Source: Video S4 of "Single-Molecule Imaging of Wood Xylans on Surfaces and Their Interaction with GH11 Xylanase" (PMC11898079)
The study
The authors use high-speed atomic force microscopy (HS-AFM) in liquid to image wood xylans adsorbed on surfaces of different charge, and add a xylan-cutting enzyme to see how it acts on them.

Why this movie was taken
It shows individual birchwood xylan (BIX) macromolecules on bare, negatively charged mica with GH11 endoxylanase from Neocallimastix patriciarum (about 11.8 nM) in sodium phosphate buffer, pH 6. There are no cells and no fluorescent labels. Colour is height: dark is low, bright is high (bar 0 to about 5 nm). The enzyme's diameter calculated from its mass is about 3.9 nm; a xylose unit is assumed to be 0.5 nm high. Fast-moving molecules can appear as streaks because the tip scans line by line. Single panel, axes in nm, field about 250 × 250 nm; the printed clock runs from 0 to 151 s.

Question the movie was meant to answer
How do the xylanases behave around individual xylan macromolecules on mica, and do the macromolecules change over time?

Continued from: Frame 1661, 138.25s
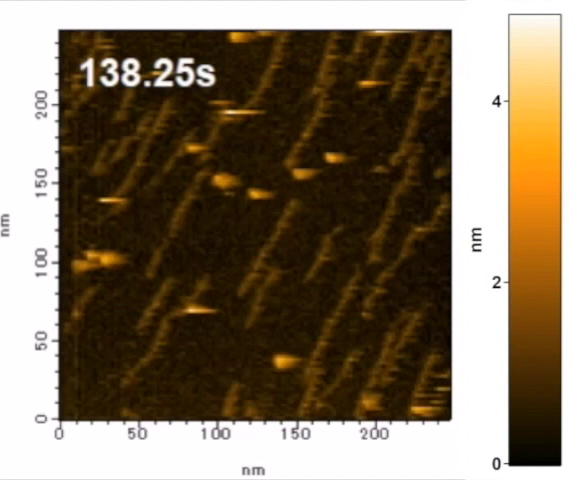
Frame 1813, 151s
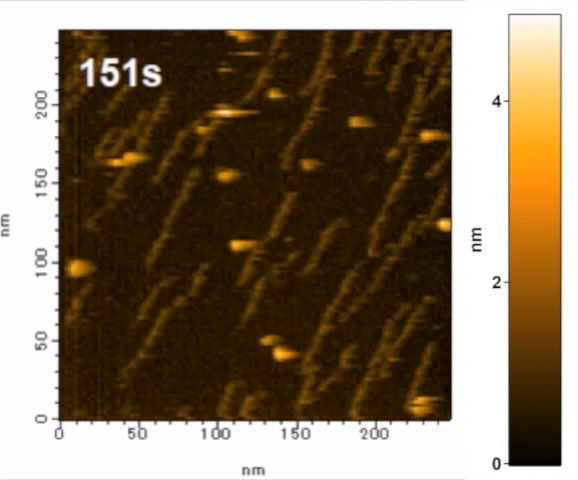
The xylanases end the movie still exchanging among xylans and mica, with most xylans at similar lengths: several isolated rods measure within a few nanometres of their starting lengths. The left-edge cluster shrinks to one tall body by 142.75 s, which then stays put, so the enzymes' association was largely reversible. Where two upper xylans meet, the tall body drops out for only a moment at 140.25 s, exposing both chains intact, and is back within half a second. The enzyme on the upper xylan steps about 10 nm along it by 149 s, while that chain's lower end stays where it has been.

Repeated streaks over the lower-left xylans from 144.75 to 149 s, probably mobile enzyme, leave the rods recognisable at 151 s. A body, probably xylanase, lingers at the upper-left strands from 144.75 s as they loop again, so they remain loosely held.

Over 151 s, transient contact and surface adhesion explain most behaviour. Mica may mask the backbone, or side groups may limit productive binding; neither is tested here, and small cuts that leave fragments adsorbed could go unseen.

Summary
Birchwood xylans lie on mica as low, extended chains sharing one direction from 0 to 151 s, so adsorption probably orders and holds them. GH11 xylanases, the taller compact bodies, move between chains and bare mica, lingering from under a second to more than a minute. The chains flex: ends bend and straighten, and mid-length gaps often close again, as at 27.5, 67 and about 124 s. The long central xylan is mostly open at one point from about 41 s, realigning briefly, as two abutting or broken segments would. A height disturbance at 53.5 s hides both molecules, but the chains reappear by 54-55 s. The associated xylans loosen from about 59 s and vanish together between 64.25 and 64.5 s, more like detachment than progressive digestion. A loose strand docks on an upper xylan at about 47 s and leaves by 98 s, returning that xylan to its original end. By 151 s, most xylans keep similar lengths while the enzymes still exchange.

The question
The movie answers this largely. Xylanases approach, linger, shift and leave (16-19, 24.5-33.25, 73-74.25 and 80-85 s), but some also stay on bare mica (17-33, 38-43 and 64.5-83 s), so lingering is not proof of xylan binding. The macromolecules do change: they bend, separate and recover, and one group leaves the surface. No cleavage is shown: isolated rods end within a few nanometres of their starting lengths, even beside long-dwelling enzymes. The nearest candidate is the central xylan, which opens just after an enzyme visit at 40 s, but that spot was already weakly traced, so two chains meeting end to end is at least as likely. The study's enzyme-free xylan movie, though much shorter, also shows alignment, bending ends and occasional streaks at a chain end, so none of these needs enzyme. It has about 3 tall bodies per frame against about 12 here, which supports most, not all, being xylanase.

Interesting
1. The xylans keep a common direction throughout, even after bending, and also do so without enzyme. The mica lattice may template them, as it does amyloid fibrils (PMC11476711), which could limit access of the backbone to the enzyme's cleft. Confidence is high for alignment, low for its cause. Rotating the mica, resolving its lattice and depositing without flow would test this.

2. The associated xylans vanish together within about a quarter of a second, soon after a second tall body appears at their edge, having covered about the same area as at the start until then. Chains may hold each other more strongly than mica, and enzyme or tip may help release them. Confidence is high for the sudden loss, low for enzyme involvement. Catalytically inactive xylanase, longer enzyme-free controls and varied tip force would test this.

3. One xylanase stays on an upper xylan from about 83 to 151 s without shortening it, but others keep to spots on nearby mica for about 40 s or longer. Long contact may therefore be mica adhesion or an unproductive stop on masked backbone. Confidence is moderate for persistence, assuming single molecules, and low for mechanism. Dwell times could be compared between xylan and bare mica, using inactive enzyme, debranched xylan and differently charged surfaces.

